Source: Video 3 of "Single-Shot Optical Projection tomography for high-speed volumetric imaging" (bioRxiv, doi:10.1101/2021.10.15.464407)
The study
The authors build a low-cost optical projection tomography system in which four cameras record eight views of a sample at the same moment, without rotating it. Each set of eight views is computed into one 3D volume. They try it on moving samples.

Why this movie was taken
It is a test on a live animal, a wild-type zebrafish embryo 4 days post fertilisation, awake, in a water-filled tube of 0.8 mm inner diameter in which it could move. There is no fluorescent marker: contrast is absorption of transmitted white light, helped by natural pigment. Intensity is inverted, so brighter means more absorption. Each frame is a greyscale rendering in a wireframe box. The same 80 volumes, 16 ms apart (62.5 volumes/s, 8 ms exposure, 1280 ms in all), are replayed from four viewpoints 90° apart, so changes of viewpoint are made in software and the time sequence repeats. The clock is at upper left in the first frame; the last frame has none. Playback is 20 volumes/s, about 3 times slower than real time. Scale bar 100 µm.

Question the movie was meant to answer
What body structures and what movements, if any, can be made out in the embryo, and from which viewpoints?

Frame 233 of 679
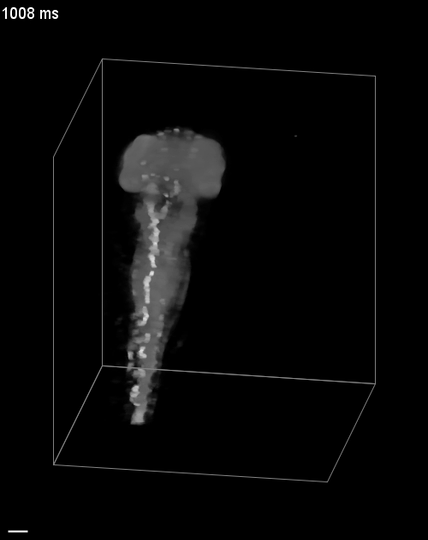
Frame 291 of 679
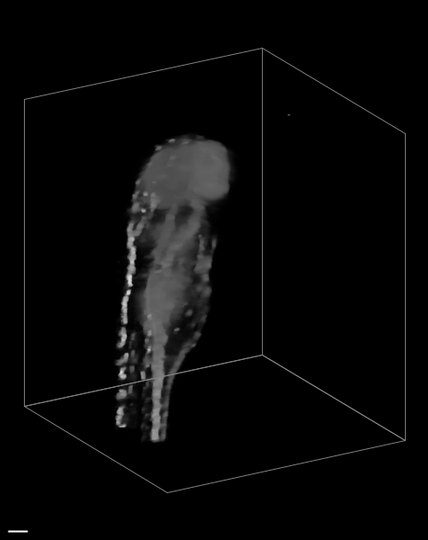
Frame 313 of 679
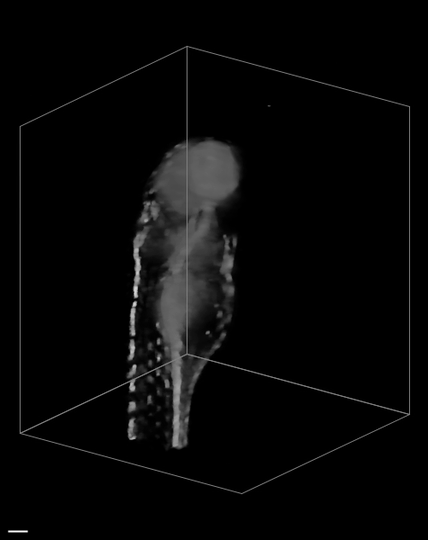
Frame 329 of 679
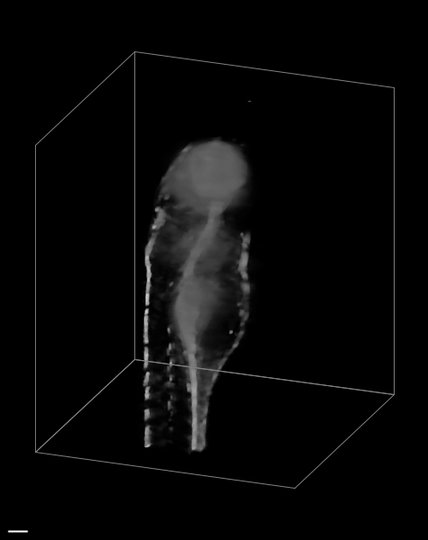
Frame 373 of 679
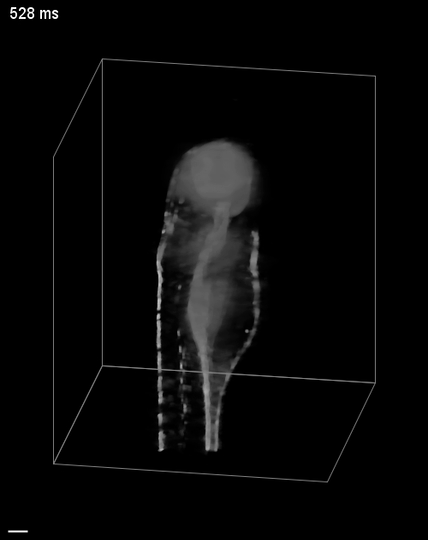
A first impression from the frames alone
Sustained, very small trunk beat near 20 Hz, with an almost still head and no advance along the tube. In the two viewpoints that show left-right motion, the notes measured a swing of about 15 µm either way at the tail end of the volume and under 1 µm at the head, throughout the 1.28 s recording. Other larvae this age usually swim in shorter episodes with larger tail bends. It could be weak struggling or slow swimming against the tube wall, a tremor, or passive flexing. The beat takes about three volumes, so a 62.5 volumes/s recording could also show a true rate near 42 Hz as near 21 Hz. In that case the apparent wave direction would be reversed, so the recorded head-to-tail lag argues against it if the lag is gradual. The reported lag is close to half a cycle, which a standing flexion with head recoil could also give.

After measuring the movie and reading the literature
Confined fish larva swims gently without moving forward
One 4-day-old zebrafish in a narrow water tube bends its body gently from side to side about 20 times a second throughout a 1.3-second recording, in a wave that runs from trunk to tail, while its head barely moves sideways and it goes nowhere; a later recording from the same run shows that the beat can stop for about 0.2 second and start again.

What could not be tested comes first: there is no anaesthetised control, no faster recording, and only 1 confined larva, in 2 stretches of one acquisition.

Within that limit the observation holds. The movie as decoded hides the true rate because every second volume is missing from the back and belly replays, where the beat appears at 10.8 Hz. Video 4 replays the same volumes without gaps and gives 20.5 Hz at 14 of 14 body levels, in the render and in the raw camera picture, so reconstruction does not create it.

The side-to-side swing grows from under 1 um at the head to 16-17 um where the volume ends. Timing lags smoothly tailward, nearly in step through mid trunk and then about 120 degrees over the hind trunk, in both views and both halves of the record. This is a partly travelling wave, not a simple flexion with recoil. The larva advances only about 2 um in 1.28 s.

Video 5, later in the same acquisition, shows the tail beating at about 21.4 Hz, slowing to 18-19 Hz, with a tailward lag in three of four windows; the fourth, while the tube turned, is unclear. Rechecking overturned one of my claims. The beating is not unbroken: sideways and depth signals both fall nearly flat for about 0.2 s near volumes 42-54, then resume for at least 2.3 s. So this fish swims in episodes, as larvae do. The stop also argues against shaking by the rig, as do a still spot and fleck.

The best reading is ordinary slow swimming that makes no headway. Larvae this age beat at 20-40 Hz with caudal bends. A true 42 Hz cannot be excluded by sampling; it would require a tail-to-head wave. Muscle drive is inferred, and whether wall contact, flow, gravity or confinement stops progress is untested.

What is left as unusual is modest: tiny bends and episodes of at least 1.28 and about 2.3 s, against bouts of about 0.15 s in free slow swims and seconds-long episodes at 2-3 days. A 4-day larva sits at that changeover. A 2.6 um axial bob once per beat is unexplained. Videos 6 and 7, another tube, give only a weak negative.

The authors say the fish swam; the passages checked and Figures 6 and 7 give no rate, wave or duration. The useful test is whole-larva recording at 300 volumes/s or more, narrow against wide tube, with and without anaesthetic.

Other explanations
1. True rate near 42 Hz aliased to 20.5 (about 7%). For: 62.5 Hz cannot separate them; no available test does. Against: the wave would then run tail to head, and the decline 21.4 to 18.5 would be a rise 41 to 44 Hz.
2. Standing flexion with head recoil (about 5%). For: head and hind end about 210 deg apart, mid trunk nearly in phase. Against: gradual lag, index 0.56-0.59.
3. Passive shaking by rig or tube (about 2%). For: whole-body axial bob at the same frequency. Against: still spot and fleck, varying frequency, and the beat stops while the tube is still being turned and runs at volumes 100-145 with the tube steady. Limit: neither spot nor fleck is proven fixed to the tube.
4. Struggling or tremor (about 3%). Against: regular beat, small bends, tailward wave. Limit: wall contact is not resolved.
5. Rendering or duplicate-frame artefact (<1%): present in raw camera images.

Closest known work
Nearest: PMC7029186 (opened by keyword). Head-embedded 4 dpf larvae oscillate at 20-40 Hz, largest bends very caudal; episodes last a few seconds at 2-3 dpf and hundreds of milliseconds by 4-5 dpf. Same: age, frequency band, caudal growth. Differs: unembedded in a tube, episode of at least 1.28 s. Left as new: only the tube setting, the very small excursion and the length of two episodes in one larva.
PMC4097112 (opened): slow swims at 28.2+/-3.5 Hz (fin beat), bouts 147+/-26 ms. Same: gentle axial gait. Differs: free fish, shorter bouts.
PMC7481021 (opened): larvae 3-12 dpf, tailward curvature wave behind a stiff head. Differs: free swimming; its worked example is 69 Hz.
PMC10281257 (opened; swim bladder filling) and PMC10849565 (title and opening only): background to the gravity idea, no kinematic match.
No paper on tail kinematics in sub-millimetre tubes was found; the search covers titles and abstracts of open papers only.

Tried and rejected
My own first claim that Video 5 beats for 3.15 s without a pause: WRONG. A depth-colour and sideways test shows amplitude falling to 0.2-0.3 px and 0.4-0.5 deg hue in volumes 43-54, against 3-7 px and 1.5-7 deg on either side; it is not merely motion turned toward the viewer, since depth colour sees the beat elsewhere.
10.8 Hz from the kept frames: alias of skipping volumes.
Phase jump (first reader's refutation): not seen.
Rig vibration: spot and fleck still, beat stops and restarts.
Measurements against or unusable: Video 5 volumes 60-100 lack a clear tailward lag; per-window frequency wanders, 16.9-22.4 Hz; raw 'background' box moved 1.46 px but lies over or near the fish by inspection of; tube-line y fit 0.71+/-0.35 px cannot test axial motion.
Videos 6-7 still spells: some fits are not small (y 1.68 px with residual 1.76; x 0.66 with residual 1.16), so the negative is weak; the same method on 10 Video 5 frames gave 2.2-2.7 px, residual 0.8-1.1. Colour tracking of Video 6 failed because it is greyscale; one MemoryError was rerun as a check.

